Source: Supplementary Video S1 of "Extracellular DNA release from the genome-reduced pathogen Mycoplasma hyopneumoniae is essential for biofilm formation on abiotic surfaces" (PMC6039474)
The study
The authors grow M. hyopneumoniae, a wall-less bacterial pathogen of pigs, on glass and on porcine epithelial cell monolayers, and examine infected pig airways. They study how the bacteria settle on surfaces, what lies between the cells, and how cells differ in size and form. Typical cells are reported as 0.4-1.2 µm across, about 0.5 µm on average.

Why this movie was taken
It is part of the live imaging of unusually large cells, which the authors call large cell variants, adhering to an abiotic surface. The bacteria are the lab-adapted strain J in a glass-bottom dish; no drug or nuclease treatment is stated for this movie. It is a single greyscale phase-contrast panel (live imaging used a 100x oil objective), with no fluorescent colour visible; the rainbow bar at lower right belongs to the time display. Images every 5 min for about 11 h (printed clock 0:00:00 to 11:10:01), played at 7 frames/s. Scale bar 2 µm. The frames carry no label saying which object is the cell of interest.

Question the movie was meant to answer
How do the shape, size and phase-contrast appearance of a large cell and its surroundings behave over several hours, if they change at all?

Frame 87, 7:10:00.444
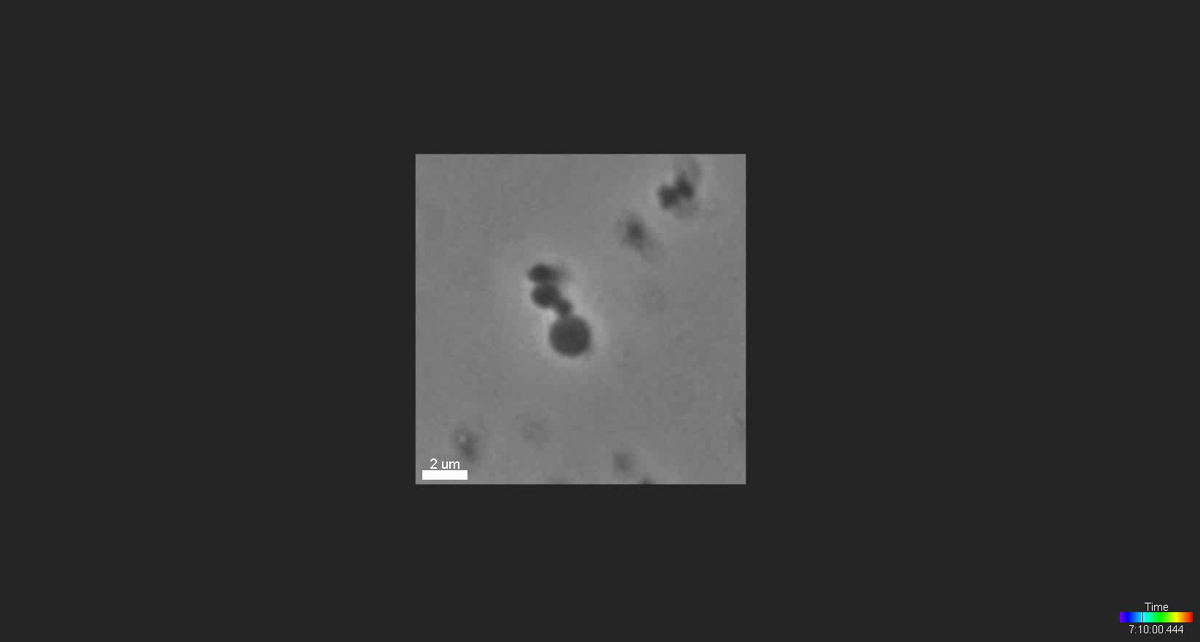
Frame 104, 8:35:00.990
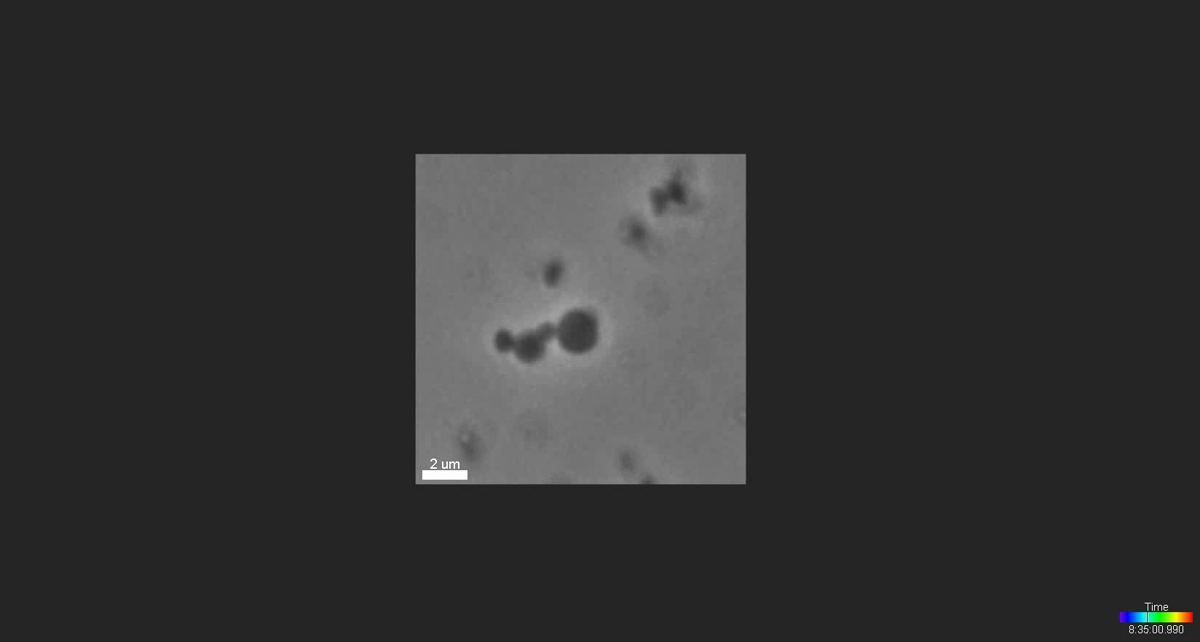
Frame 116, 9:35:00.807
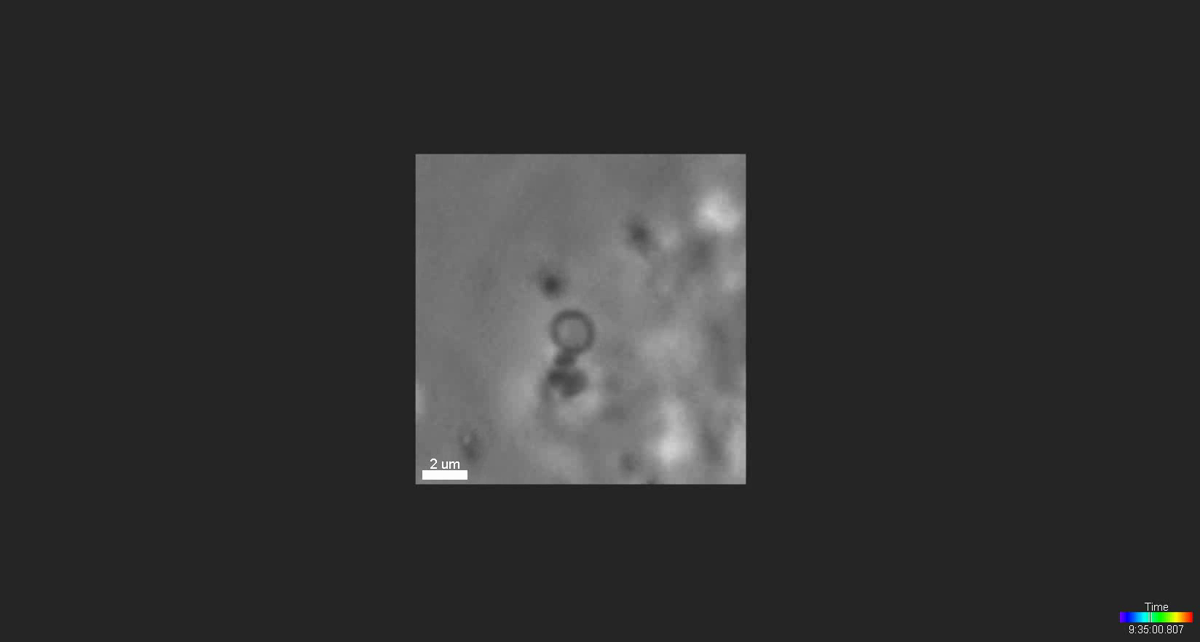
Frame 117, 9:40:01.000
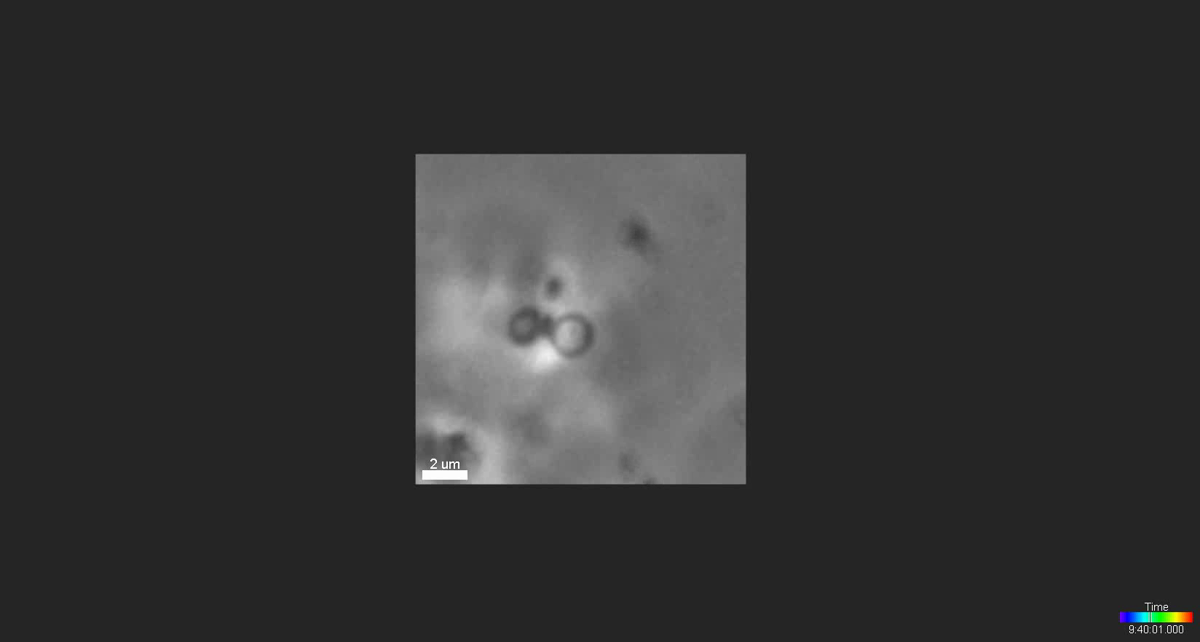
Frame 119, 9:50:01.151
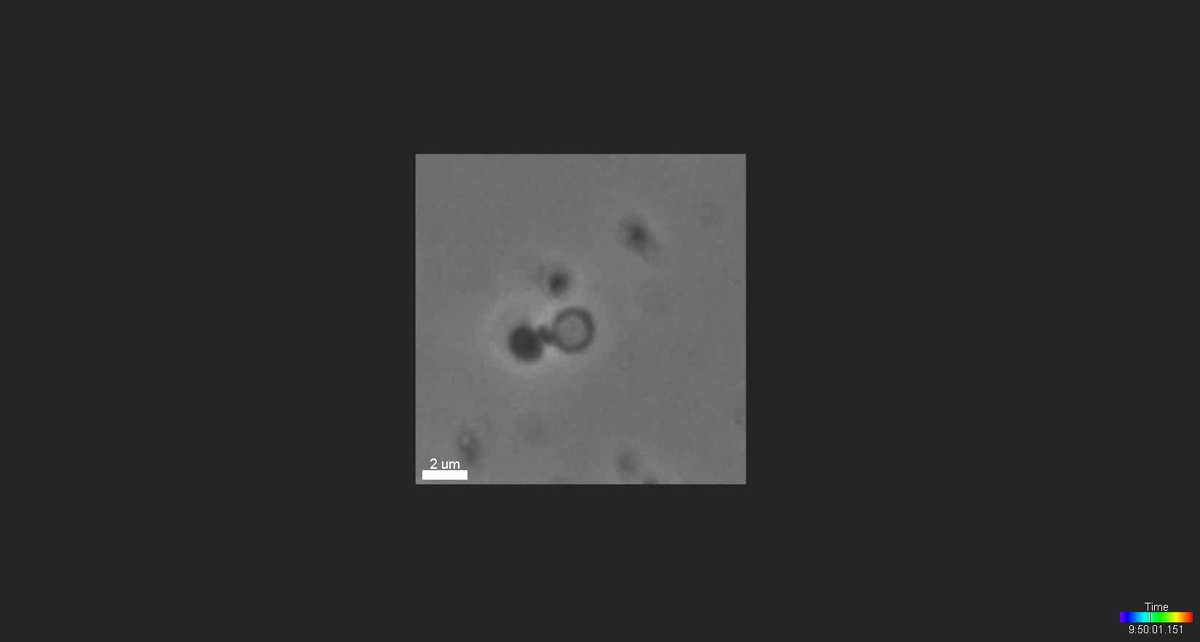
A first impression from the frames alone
A dense large cell becomes a phase-pale ring, with most of the loss in one 5-minute step and slight swelling. The unit is uniformly dark at 8:40, has lost about two thirds of its contrast by 8:45, is a clear ring by 9:05, and is almost as pale inside as the medium by 9:15. It widens from about 1.9 to 2.1-2.2 µm in the first step, and the background is even. Swelling that small cannot dilute the contents enough, so a leak through a membrane that stayed closed is likely. The fast loss followed by about 30 minutes of slow paling suggests two steps: small or mobile contents escape first, while larger complexes leave slowly or stay in the rim. A large vacuole pushing cytoplasm to the edge is the main alternative. The background predicts no such transition in an untreated cell.

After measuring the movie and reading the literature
Large mycoplasma cell empties into a ghost
A large wall-less bacterium loses about half its optical contrast within five minutes and most of the rest over the next 15-25 minutes, leaving a pale ring; the paper already reports this as a leaky "ghost cell" but plots no time course.

What was not tested comes first. Neither movie has a membrane, cytoplasm or dye signal, so the leak is inferred, and frames 5 minutes apart leave one point to define the fast phase.

The large cell at the anchored end of the chain does empty. It is evenly dark until 8:40, paler at 8:45 and a smooth ring by about 9:00. Centre contrast falls from 0.454 to 0.244 in one interval, then more slowly to about 0.07. Whatever window, background and baseline are used, the first step is 45-49%, not two thirds. The attached neighbour, a distant cluster and the background hold steady, so this is not focus or illumination.

Swelling is not established. The outline widens by 6-9%, but a simulated sphere of fixed radius that empties to a shell appears to widen as much or more. The first reader's argument against dilution holds: even real widening would leave contrast near 0.39. A vacuole should darken the rim, which instead lightens from 0.41 to 0.27 in the first step. A leak is the best reading.

The two-step idea is narrower than first claimed. In this cell the evidence is weak: the 8:45 point is always paler than a single leak starting at 8:40 predicts, but the improvement from adding a fast step ranges from negligible to strong with the window chosen (F 1.8-28.8). The cell in Video S2 shows it better: contrast drops to 0.267 between frames 50 and 51, lingers, then declines, and the single leak misses by 0.10. Its time base is uncertain, since 137 frames at 5 min do not fill the stated 24 h. So 2 of 2 measured cells show a tail. Against generality, Figure 6 shows 3 of 3 cells as clear rings, described as reached within 5 minutes. That small contents leave before large ones is untested; a pore that narrows would look the same.

The source already describes the event: large cell variants turn from phase dark to translucent ghosts, spontaneously and on numerous occasions, this movie is captioned as such a transition, and a dye-imaged cell takes up TOTO-1 when pale. Stain throughout that ghost suggests nucleic acid can remain inside, in one cell of a different recording. The picture of Fig. S4 could not be opened.

In sum: a real event, already reported and explained, with an unreported time course in two cells and a tentative slow tail.

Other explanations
Internal vacuole pushing cytoplasm outward: about 5%. For: clean ring; protoplasts can hold large vacuoles (PMC7264237). Against: the rim lightens in the first step and the in-cell deficit halves; stain fills the ghost in Figure 6J (another cell). For it in part: during the tail the rim stays steady or slightly darkens while the centre pales, so some material may collect at the membrane; not separated.
Focus or illumination: under 2%. For: debris gives the neighbour a brief ring at frame 117. Against: steady neighbour, cluster and panel through the event; permanent.
Dilution by swelling alone: under 3%.
Single constant leak, no second step: about 45% for S1 alone, lower with S2. For: S1 F as low as 1.8; in Figure 6D-F 3 of 3 cells are shown as clear rings and the legend says 5 minutes, which if literal means no long tail in those cells. Against: S2. A pore that narrows gives the same curve as small contents leaving before large ones.

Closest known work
Nearest: PMC6039474 (source, opened): same transition, same movie, same leak explanation. Left as new: only the measured time course in two cells (about half lost in one frame, then a tail).
PMC4834629 (opened, passages): explosive lysis of round P. aeruginosa cells, 86% of round cells lasting under 60 s and then destroyed; here a round ghost persists and no endolysin is shown.
PMC10865782 (opened, passages): phage lambda lysis leaves less refractile rod-shaped ghosts; walled and explosive.
PMC7264237 (opened, passages): enlarged protoplasts with vacuoles, the optical look-alike.
PMC9780837: abstract opening only; vesicles releasing sucrose through light-opened pores. PMC11603768 and PMC9865829: opened for contrast terms, no match. Searches found no other report of staged emptying in a mycoplasma; this covers titles and abstracts of open papers only.

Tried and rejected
Swelling as shown: a fixed-radius simulation reproduces the widening. Focus, gain and duplicated frames: excluded. Neighbour as a ring at 9:40: passing bright debris, dark again by frame 118. "Two thirds lost in one step": 45-49%. Whole-field deficit including the halo is near zero before and after, so dry mass cannot be measured; only in-cell values were used. "No such transition expected in an untreated cell": the source reports it as spontaneous. My earlier single F value of 8.4 for S1 was one choice among sixteen-fold settings; the range is 1.8-28.8.

